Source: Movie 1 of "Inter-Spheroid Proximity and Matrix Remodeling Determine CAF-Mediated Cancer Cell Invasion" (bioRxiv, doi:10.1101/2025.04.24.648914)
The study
The authors embed spheroids of MCF7 cells (human luminal A breast cancer line) and of 19TT cells (immortalised human breast cancer-associated fibroblasts, CAFs) in 3D collagen-I gels. They film the cells and the matrix, varying whether CAFs are present, how far away they are, and whether matrix metalloproteinases are inhibited.

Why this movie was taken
It is the condition without CAFs, for comparison with the co-embedded spheroids. One MCF7 spheroid sits alone in 3 mg/ml collagen, with no drug. Red is mCherry in the MCF7 cells; green is collagen fibres seen by confocal reflection. Single merged panel, 10x objective. The printed clock runs from 0 h to 48 h over 49 frames, so about 1 h per frame, although the methods give 2 h intervals. 0 h is the start of imaging, about 1 h 10 min after seeding. Whether frames are single planes or projections is not stated. The scale bar has no printed value; it is probably 100 µm, judging from the stated 849 µm field.

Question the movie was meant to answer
What happens to the size, shape and edge of an MCF7 spheroid, and to the collagen around it, over 48 h without CAFs?

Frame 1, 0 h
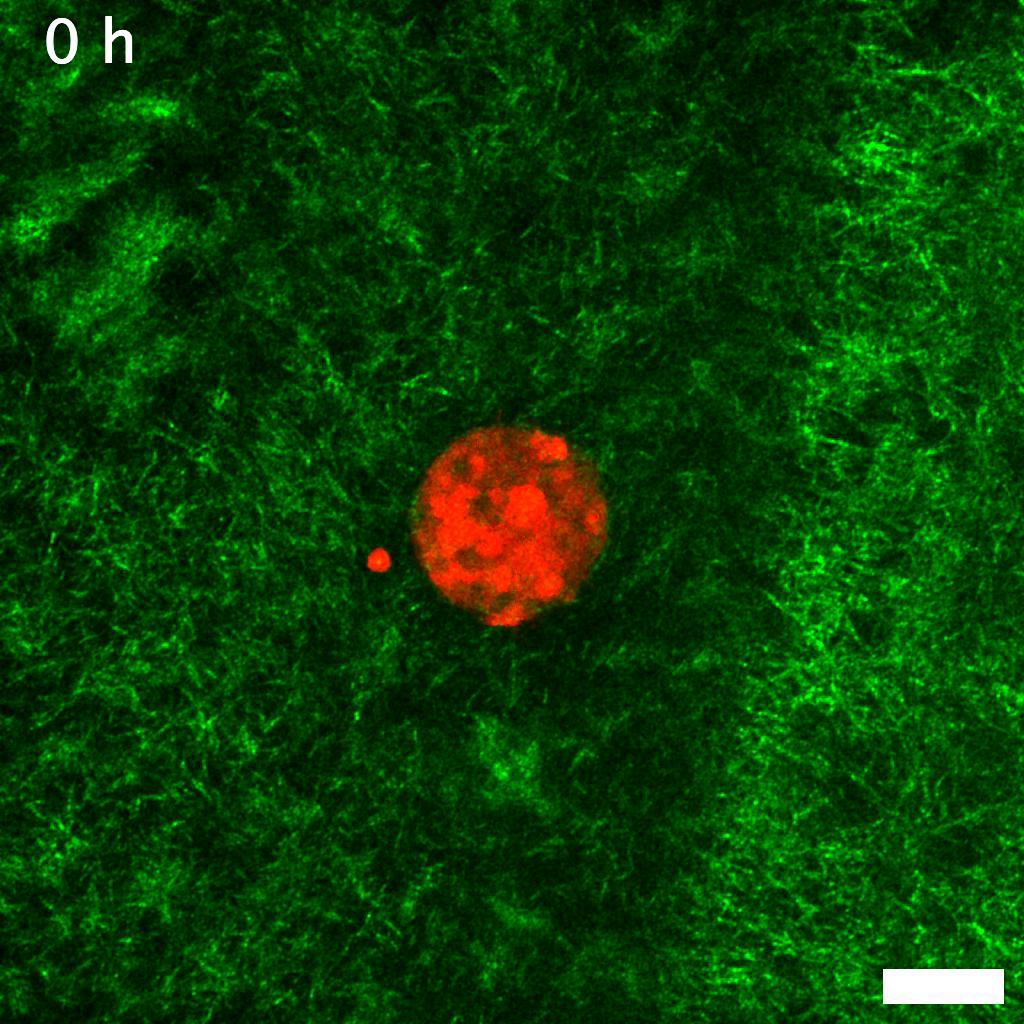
The MCF7 spheroid is a compact ball of luminal epithelial tumour cells, roughly 160 µm across if the bar is 100 µm, newly enclosed in a fibrillar collagen-I gel. In other work, MCF7 cells keep strong E-cadherin junctions, make little of the proteolytic machinery that opens collagen, and tend to grow as a cohesive mass rather than shed single cells. Such a mass can enlarge by proliferation, pushing on the matrix, or advance by pulling on fibres through integrins. CAFs would normally add contraction, fibre alignment and matrix proteolysis; with none here, the movie tests what the tumour cells and collagen do alone.

At the start the spheroid is nearly circular and smooth-edged, with no strands or protrusions in the gel, as expected when junctions and cortical tension round up the aggregate. mCherry is patchy, probably because cells express it unequally, though depth within the spheroid also affects brightness. One small, round mCherry-positive body lies just outside, probably a cell or fragment left from seeding rather than an invader.

The collagen is a mesh of short fibres without clear radial alignment toward the spheroid. Its uneven density was probably set during gelation, since reflection also varies with fibre orientation and depth; so later remodelling must be judged against this baseline.

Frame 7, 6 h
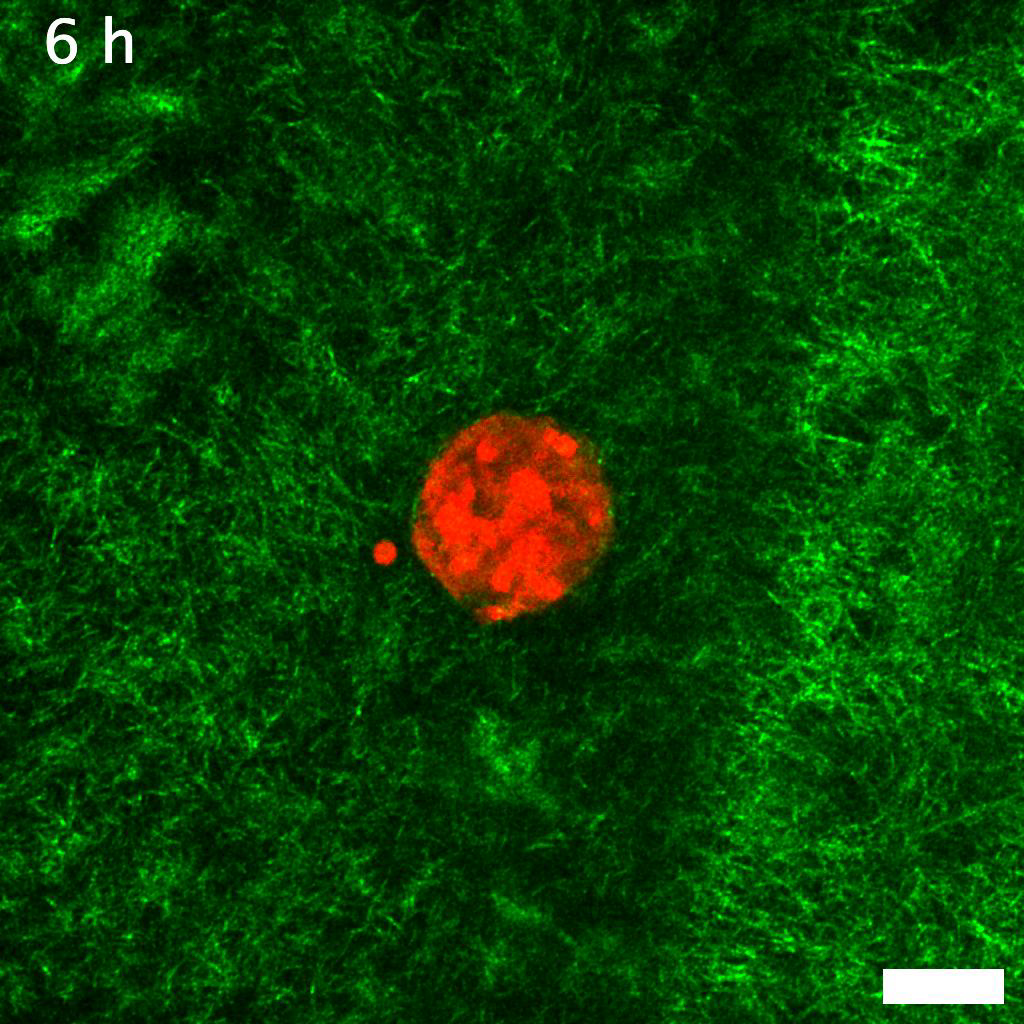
The MCF7 cells stay together as one cohesive epithelial mass that enlarges only slightly, its diameter rising by 2–3% over 6 h (about 159 to 162 µm if the bar is 100 µm). So small a gain could come from early proliferation, cell swelling, slight spreading or a shift in the optical section, and it does not yet establish growth. The strongly mCherry-positive cells largely keep their relative positions, so there is little large-scale mixing. The margin becomes slightly less circular, with a flatter stretch on one lower side, but no strand or cell leaves it; probably junctions and cortical tension still hold the surface together.

The detached body stays round and moves about 8 µm, mostly in the same direction as the spheroid's cells (5–6 µm) and the collagen around them (about 4 µm), which fits gel settling or drift better than migration. Apart from that shared shift, the collagen keeps its original pattern of dense and sparse regions, with no clear new radial alignment or cleared zone, so any traction or proteolysis by the tumour cells is too weak to see at this scale.

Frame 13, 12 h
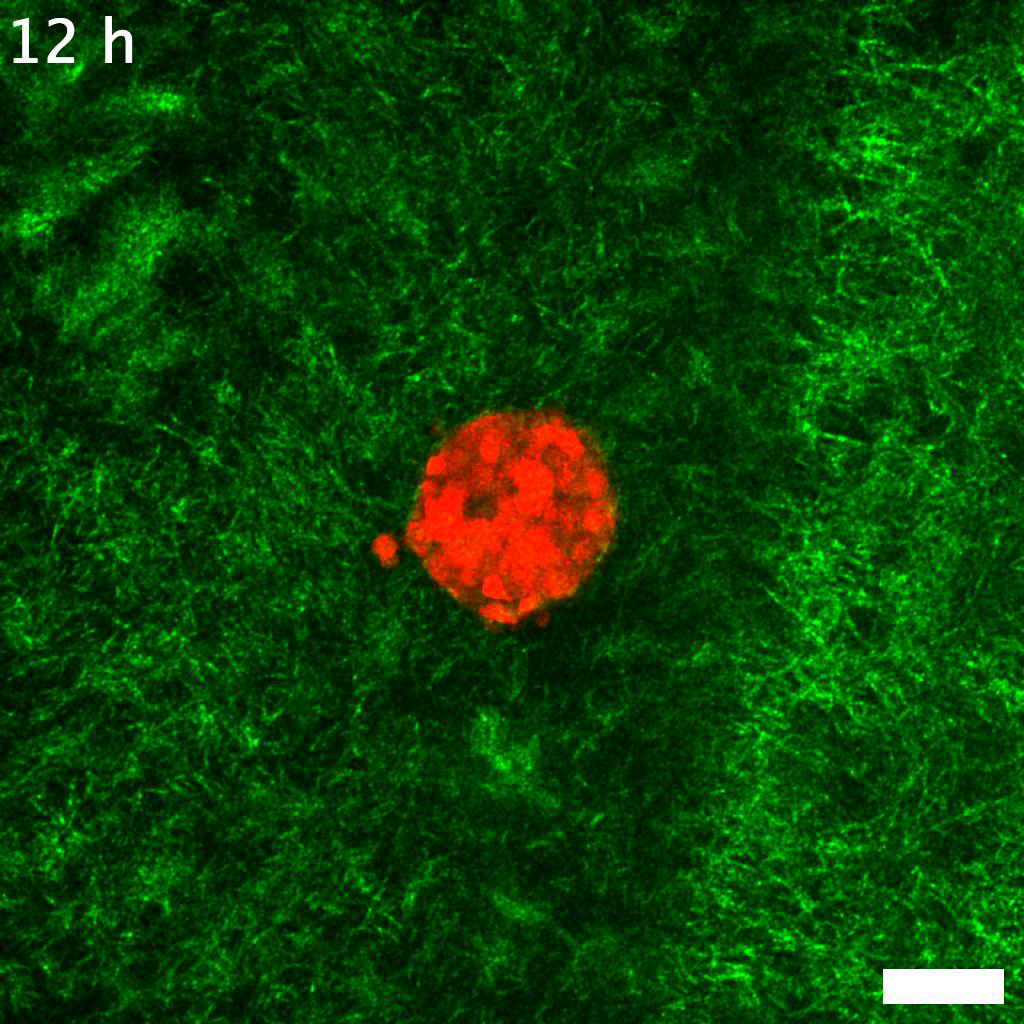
The MCF7 spheroid continues to expand slowly as one mass, gaining roughly another 5–6% in diameter (about 162 to 171 µm if the bar is 100 µm). The gain builds gradually while the collagen shifts by only about 1 µm as a whole, so drift alone is now a poor explanation; early proliferation with slight spreading is likelier, though no division can be resolved and a change in optical section remains possible. More of the spheroid is strongly mCherry-positive, perhaps from reporter accumulation or cells entering the plane, so brightness cannot be read as cell number.

The spheroid and the detached body make a first, brief contact. A dim mCherry-positive patch bulges from the facing margin by about 8 h, a faint bridge spans the gap at 10–11 h, and it has thinned or gone by 12 h, when the body is bilobed instead of round. This suggests living cells reaching toward each other and a body that is blebbing, reshaping or dividing, although fragmentation is not excluded. Elsewhere surface cells make the margin slightly bumpier, and by 12 h tiny mCherry-positive bodies sit at its upper and lower edges; they could be blebs, loosened cells or debris, and no strand enters the gel. The collagen shows no clear new alignment, compaction or cleared track.

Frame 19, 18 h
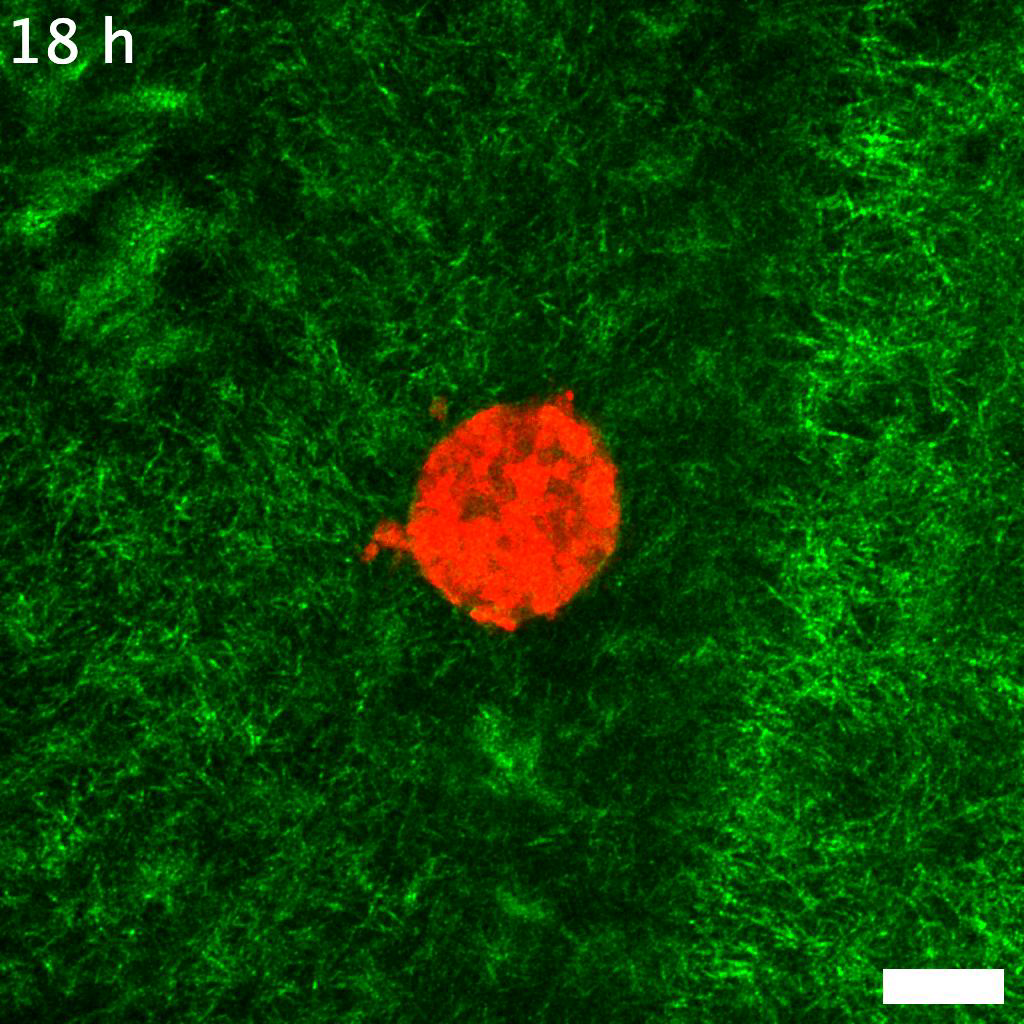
The tumour cells still behave as one cohesive epithelium, and the spheroid gains another 5–6% in diameter (roughly 171 to 181 µm if the bar is 100 µm). That suits proliferation with slight rearrangement, though no division is resolved.

The clearest activity is in the detached body. At 13–15 h it lengthens along the line to the spheroid, mainly by extending an irregular lobe outward, away from the spheroid (its far tip moves out by roughly 15 µm), while the growing margin closes most of the remaining gap. The two are firmly joined by 16 h and remain bridged at 18 h. This makes a living MCF7 cell or small cluster likelier than inert debris. The resulting spur was made by an outside cell joining on, probably stabilised by E-cadherin, so it should not be counted as an invasive strand grown out of the spheroid.

At one upper shoulder a small bud persists from about 15 h. On the other side of the upper margin a dim mCherry-positive body, visible from about 13 h, sits just off the surface, perhaps a shed cell or fragment or a cell only partly in the plane. The collagen landmarks hold, with no resolvable track or alignment.

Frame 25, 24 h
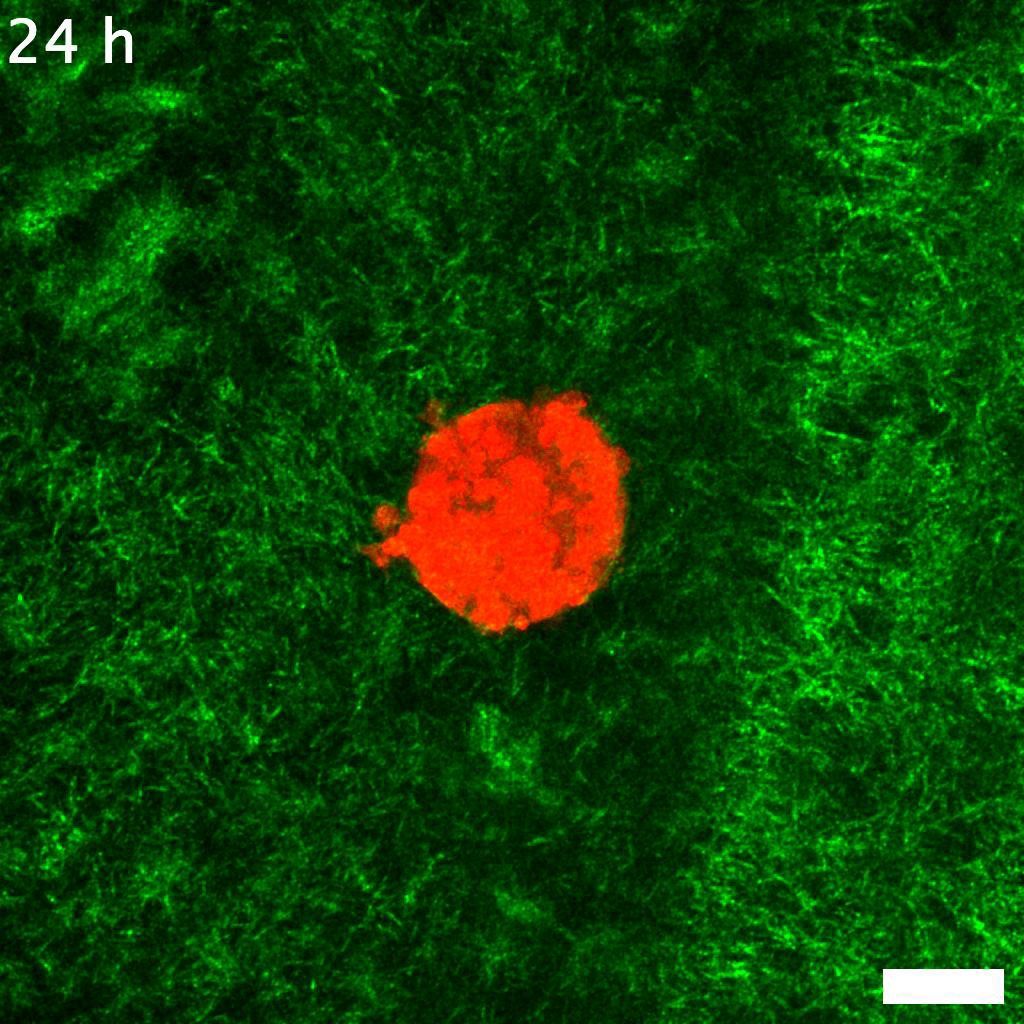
The MCF7 mass keeps expanding while its margin becomes more active. Its diameter rises about 6% (roughly 181 to 193 µm if the bar is 100 µm), consistent with continuing proliferation, though no division is resolved. The upper bud broadens into a lobed bulge, and smaller bumps appear on the neighbouring flank, so surface cells are probably protruding or being pushed outward locally while staying attached.

The joined satellite rearranges within hours. A rounded body separates from the bridge by 20 h, closes against it into a compact cluster by 21–22 h, then sits above a reopened, outward-pointing arm. This supports live, blebbing or reshaping cells, but the arm reaches no farther than at 18 h, so it is not net invasion. The dim upper body barely moves as the expanding margin closes on it.

The collagen landmarks hold, without resolvable alignment or clearing; any force or proteolysis is weak or very local.

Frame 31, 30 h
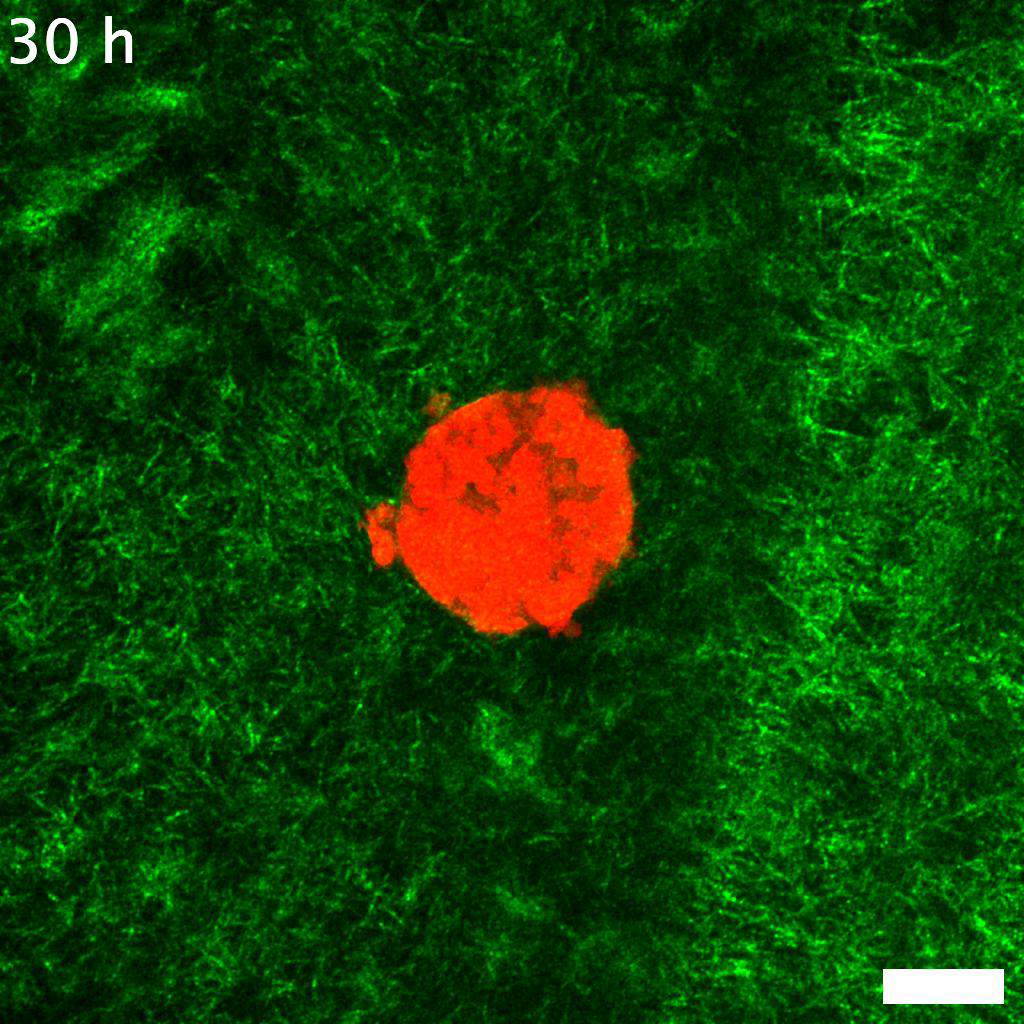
The MCF7 mass keeps expanding as one epithelium, its diameter rising about 6% (roughly 193 to 205 µm if the bar is 100 µm, attached lobes included), with broad advance on both flanks. Since 0 h the gain is nearly 30%, or a little over two-fold in volume if the spheroid enlarges equally in depth. Cultured MCF7 cells typically double in one to two days, so only fast proliferation could supply this alone, and spreading may contribute; no division is resolved.

Surface cells stay active but attached. A bud appears on the lower margin at about 28 h and becomes a lobed bulge by 30 h, while the upper bulge changes shape and advances little more than its surroundings. The satellite cluster withdraws its outward arm by 27–28 h, then lies along the surface as the margin approaches, its bridge narrow or lost in this view. That weakens any reading of the arm as invasion. The dim upper body stays nearly in place as the advancing margin reaches it, so the spheroid comes to the body more than the reverse.

The collagen landmarks hold, with no visible track or new alignment.

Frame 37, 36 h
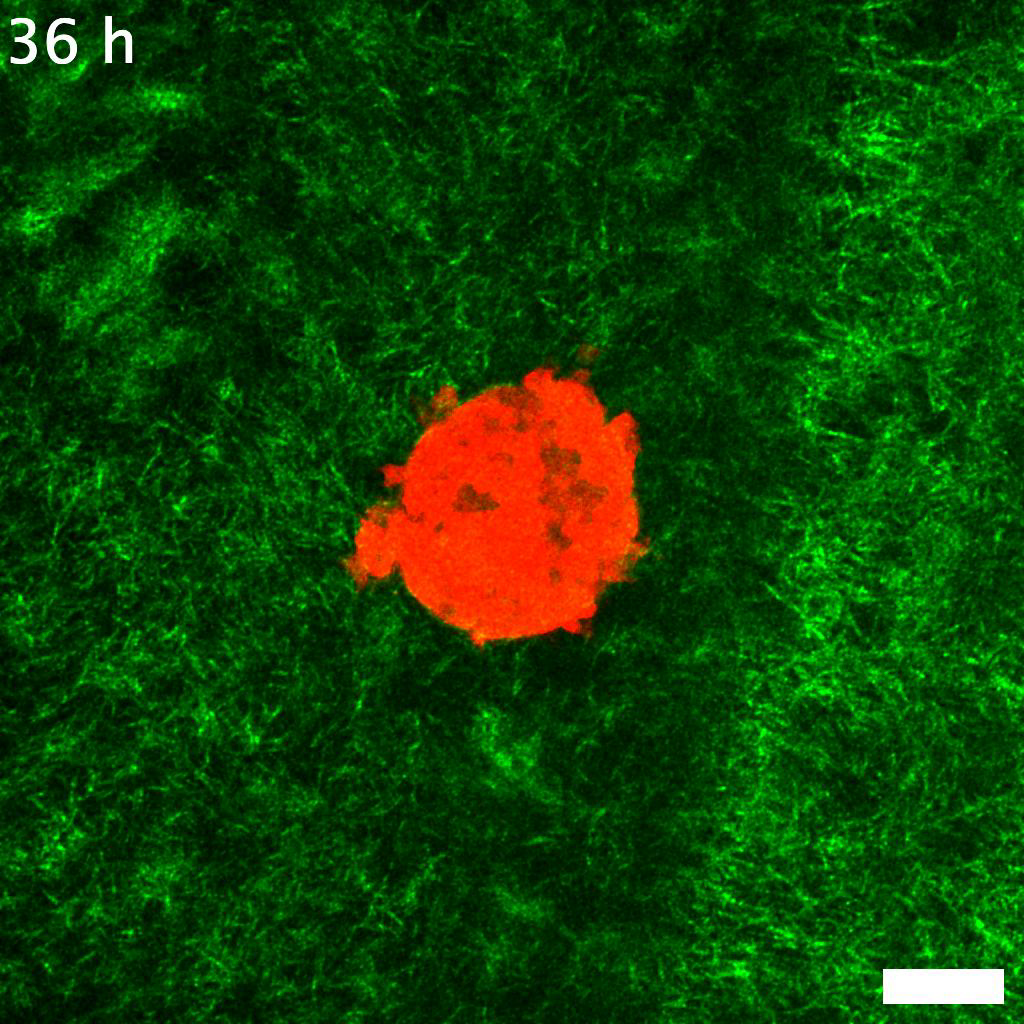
The MCF7 mass still behaves as one cohesive epithelium, but its surface cells become more protrusive. With its attached lobes it gains about 7% in diameter (roughly 205 to 220 µm if the bar is 100 µm), while distinct lobes emerge on the upper shoulder and flanks. A bud near the satellite appears by 32 h, flattens, then re-extends by 35–36 h, which suggests reversible protrusion more than steady advance.

The satellite cluster broadens and regains wide contact with the spheroid by 34–36 h, probably through renewed cell–cell adhesion. It puts out a short spike at 33 h, withdraws it, and ends with ragged outward projections, so it is probing the collagen again. The older dim body on the upper flank also changes, gaining a smaller lobe beside it along the margin by 35–36 h, so it too is probably living and reshaping.

Beyond the upper bulge, another dim body appears at about 32–33 h, seems thinly linked to it at 34 h, and lies some 15–20 µm out by 36 h. It may be a shed cell, a fragment or a protrusion tip entering the plane; it is not yet clear single-cell invasion. The collagen shows no resolvable alignment or clearing.

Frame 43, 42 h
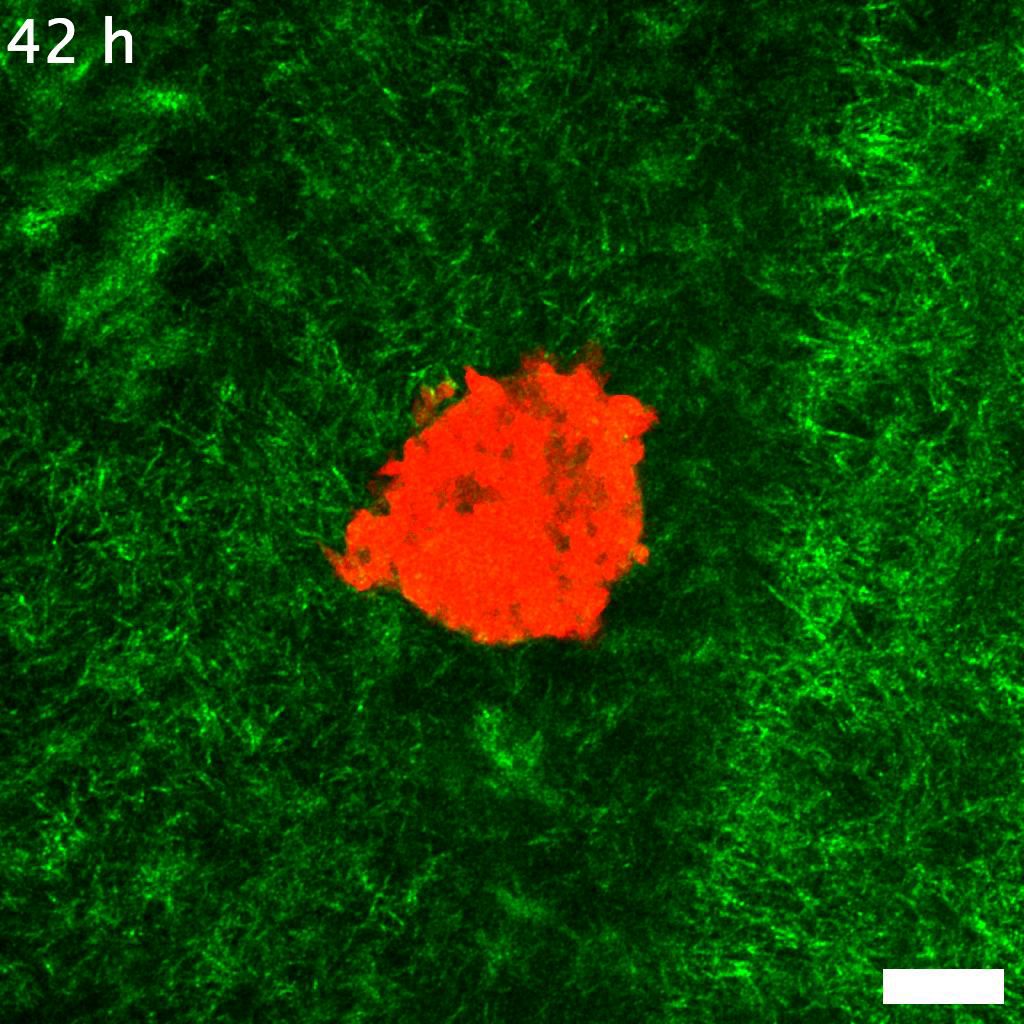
The MCF7 mass is still cohesive, but its expansion is uneven: several groups of surface cells advance while staying attached, so the rounded outline turns angular. With its lobes it gains about 6% in diameter (roughly 220 to 234 µm if the bar is 100 µm), compatible with proliferation plus spreading. The flank bud above the satellite merges into the broadening margin by about 38–39 h, and spaces beside lower buds fill in. Cells are therefore probably being pushed outward behind some protrusions.

The upper shoulder lobe extends some 15–20 µm, and a new bump on the upper flank sharpens by 42 h. The satellite puts out an outward spike from about 38–40 h, still present at 42 h and reaching roughly 15–20 µm beyond its 36 h tip; this is modest local advance, perhaps integrin-mediated. A lower-flank spike at 38 h retracts within an hour. The older body on the upper flank becomes a row of two or three lobes lying along the margin, some 40–50 µm long, so living cells there are spreading over the spheroid's surface or entering the plane, not heading into the gel.

The dim body beyond the upper bulge hardly moves while the margin lobe grows out to it, and the two become continuous. A protrusion tip or a loosely attached cell overtaken by the advancing lobe would both fit. The collagen shows no resolvable alignment or cleared track.

